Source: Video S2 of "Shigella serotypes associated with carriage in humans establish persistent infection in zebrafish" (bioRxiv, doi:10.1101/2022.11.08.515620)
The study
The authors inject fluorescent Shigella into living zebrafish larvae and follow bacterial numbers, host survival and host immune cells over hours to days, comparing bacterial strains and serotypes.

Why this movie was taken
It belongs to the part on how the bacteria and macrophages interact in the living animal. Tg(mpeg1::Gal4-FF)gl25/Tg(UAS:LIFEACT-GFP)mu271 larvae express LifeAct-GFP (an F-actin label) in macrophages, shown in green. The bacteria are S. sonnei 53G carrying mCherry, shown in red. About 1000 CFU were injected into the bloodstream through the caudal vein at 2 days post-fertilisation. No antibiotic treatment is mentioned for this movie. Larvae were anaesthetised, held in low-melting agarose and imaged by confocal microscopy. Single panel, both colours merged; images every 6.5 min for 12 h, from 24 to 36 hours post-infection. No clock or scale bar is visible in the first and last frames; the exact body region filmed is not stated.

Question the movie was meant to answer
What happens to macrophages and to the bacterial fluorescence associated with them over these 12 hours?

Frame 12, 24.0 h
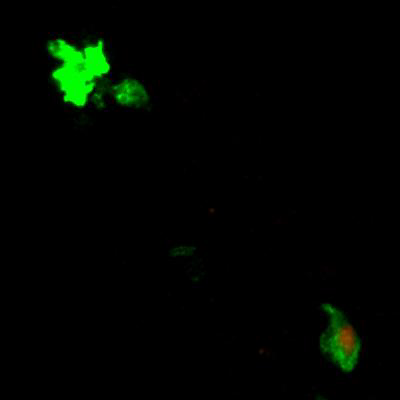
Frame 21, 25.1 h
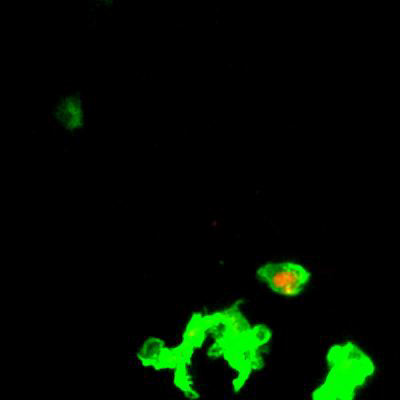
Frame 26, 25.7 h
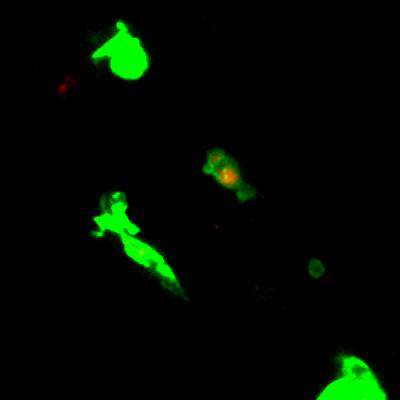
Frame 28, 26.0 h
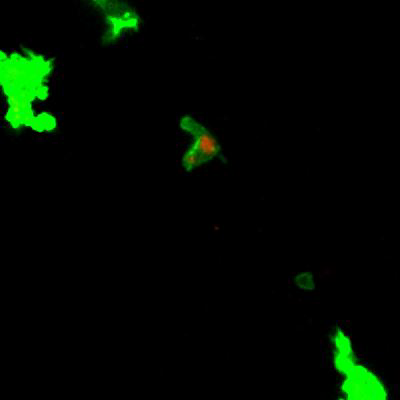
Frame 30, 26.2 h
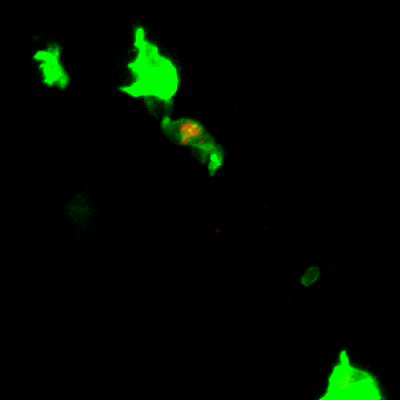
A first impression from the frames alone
One macrophage keeps an S. sonnei load all film with no steady mCherry rise, visible digestion or host death. Seen: mCherry stays inside a cell with a moving LifeAct cortex at 24.0, 27.0, 30.2, 32.8 and 36.0 h. It remains a compact mass plus one or two packets, and its total varies with shape and focus without a trend. Known: Shigella can multiply many-fold over such a time in permissive cells, and macrophages can digest bacteria in hours or die of infection. Inference: none of these outcomes dominates, so growth and killing may be balanced, or the bacteria may be non-growing, tolerant or dead but still fluorescent. A stalemate in a motile cell would make a mobile reservoir.

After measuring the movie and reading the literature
Macrophage holds a stable Shigella load twelve hours
One macrophage in one living fish larva kept a lump of red Shigella fluorescence for about 12 hours without visibly dying and without a many-fold lasting change in the signal, which the authors themselves report and plot from this same movie; whether the bacteria were alive was not tested.

What cannot be tested comes first. The movie has one loaded macrophage, in one larva, without a viability or division marker or a dead-bacteria control. Everything below concerns 1 of 1 followed cell.

Shigella often kills macrophages, so a host that carries it for half a day deserves a check. The cell is visible in 110 of 110 frames, moves, and keeps its red mass and a lively GFP cortex. One 111 px step at frames 21-22 makes identity likely rather than proven; the red sum is continuous across it and no comparable red object is nearby.

Red signal averages 1.05 +/- 0.18 of its starting value. The first reader's "no trend" is nearly right. Frames 41-100 are flat (0.97-fold), the reader's own window rises 1.21-fold, and the full film 1.35-fold (bootstrap 1.13-1.62). An added 8-fold gain or loss would have been seen. Against a simple steady load stand a 2.4- to 3.4-fold early swing that reverses by frame 28, rising peak brightness, a wider load after frame 100, and a 0.39 correlation with local GFP. Bleed-through is too small to make the load, and the rise remains after GFP is removed. Fast swings probably reflect focus and packing; the field also drifts. Other red objects appear in 35 of 110 frames, so small losses or transfers are not excluded.

Retention and host survival are therefore seen. "Stalemate" is not. Live non-growing bacteria, dead bacteria with lasting mCherry, and balanced growth and killing would look alike. Round smooth red bodies resemble the diffuse phagosomal label that an earlier zebrafish study reads as degraded bacteria, while the authors favour altered live forms. Culturable, antibiotic-insensitive bacteria at 144 hpi support survival somewhere in the larva, by another injection route. "Mobile reservoir" is weak: the cell shifts only 19 px net over the last 50 frames.

The preprint already states the result, 1.21 +/- 0.21 fold over 12 h, from this movie. Fig. 3C shows the cell and Fig. S3C plots every frame; that trace matches mine from frame 1, which also shows the stage-one clock is up to 1.2 h early. The published paper repeats it. Reduced vacuole escape and killing by S. sonnei were known, and non-replicating persistence has been shown with a dilution reporter in Enterobacter.

What remains open is the live fraction of this fluorescence. The finding itself is the authors' own result.

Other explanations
Explanations for the steady signal (probabilities of cause, all untested here):
1. Live, little or no growth, about 40%. For: culturable bacteria at 144 hpi, with nalidixic acid insensitivity (Fig. 1B, D). Against: those are whole-larva hindbrain infections at later times; at the 24 h stage the population was antibiotic-sensitive.
2. Dead or digested bacteria with lasting mCherry, about 35%. For: smooth round red bodies; an earlier zebrafish paper reads diffuse red label in macrophage phagosomes as bacteria killed and degraded (PMC3764221); whole-larva CFU falls at 24-96 hpi, though by the hindbrain route. Against: authors read round forms as pleomorphic or L-form-like.
3. Balanced growth and killing, about 20%. For: near-flat net signal. Against: no division or loss event resolved.
4. Several hosts or cargo exchange, about 5%. For: crowded frames, the 111 px step, other red objects in 35 of 110 frames. Against: the dim host and red mass reappear after contacts.
Small rise: real growth or optical drift cannot be separated; a static speck drifted about 20 px. GFP bleed-through is too small to explain the load.

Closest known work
PMC10582909 (opened): published version; same statement, number and movie. Adds pleomorphic or L-form-like shapes. Nothing is left as new in the observation except the window-dependence of the small rise and the clock correction.
PMC6918081 (opened): S. sonnei escapes the vacuole and kills human macrophages less than S. flexneri; hours, in culture, no single-cell load over 12 h.
PMC3764221 (opened): zebrafish macrophages followed live with S. flexneri; hosts may die, or, with T3SS- bacteria, survive with degraded, diffuse label. Other species, earlier times.
PMC12308687 (opened): Enterobacter persists without replication or overt cytotoxicity in human macrophages, shown with a dilution reporter; this is the test missing here. Other genus.

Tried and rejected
First tracker lost the cell after the frame 21-22 jump; its later values were dropped. Strictly "no trend" is rejected for the full film but holds for frames 41-100. Early surge as growth: rejected, reverses by frame 28. Bleed-through as source of the load: rejected. Many-fold growth, complete loss of signal and visible host death: rejected for this cell. Corrected from my first version: I had compared sums from two disc sizes at frames 21-22, and given only the larger measure of the early swing. "Mobile" is weakened: net displacement is only 19 px over frames 60-110.

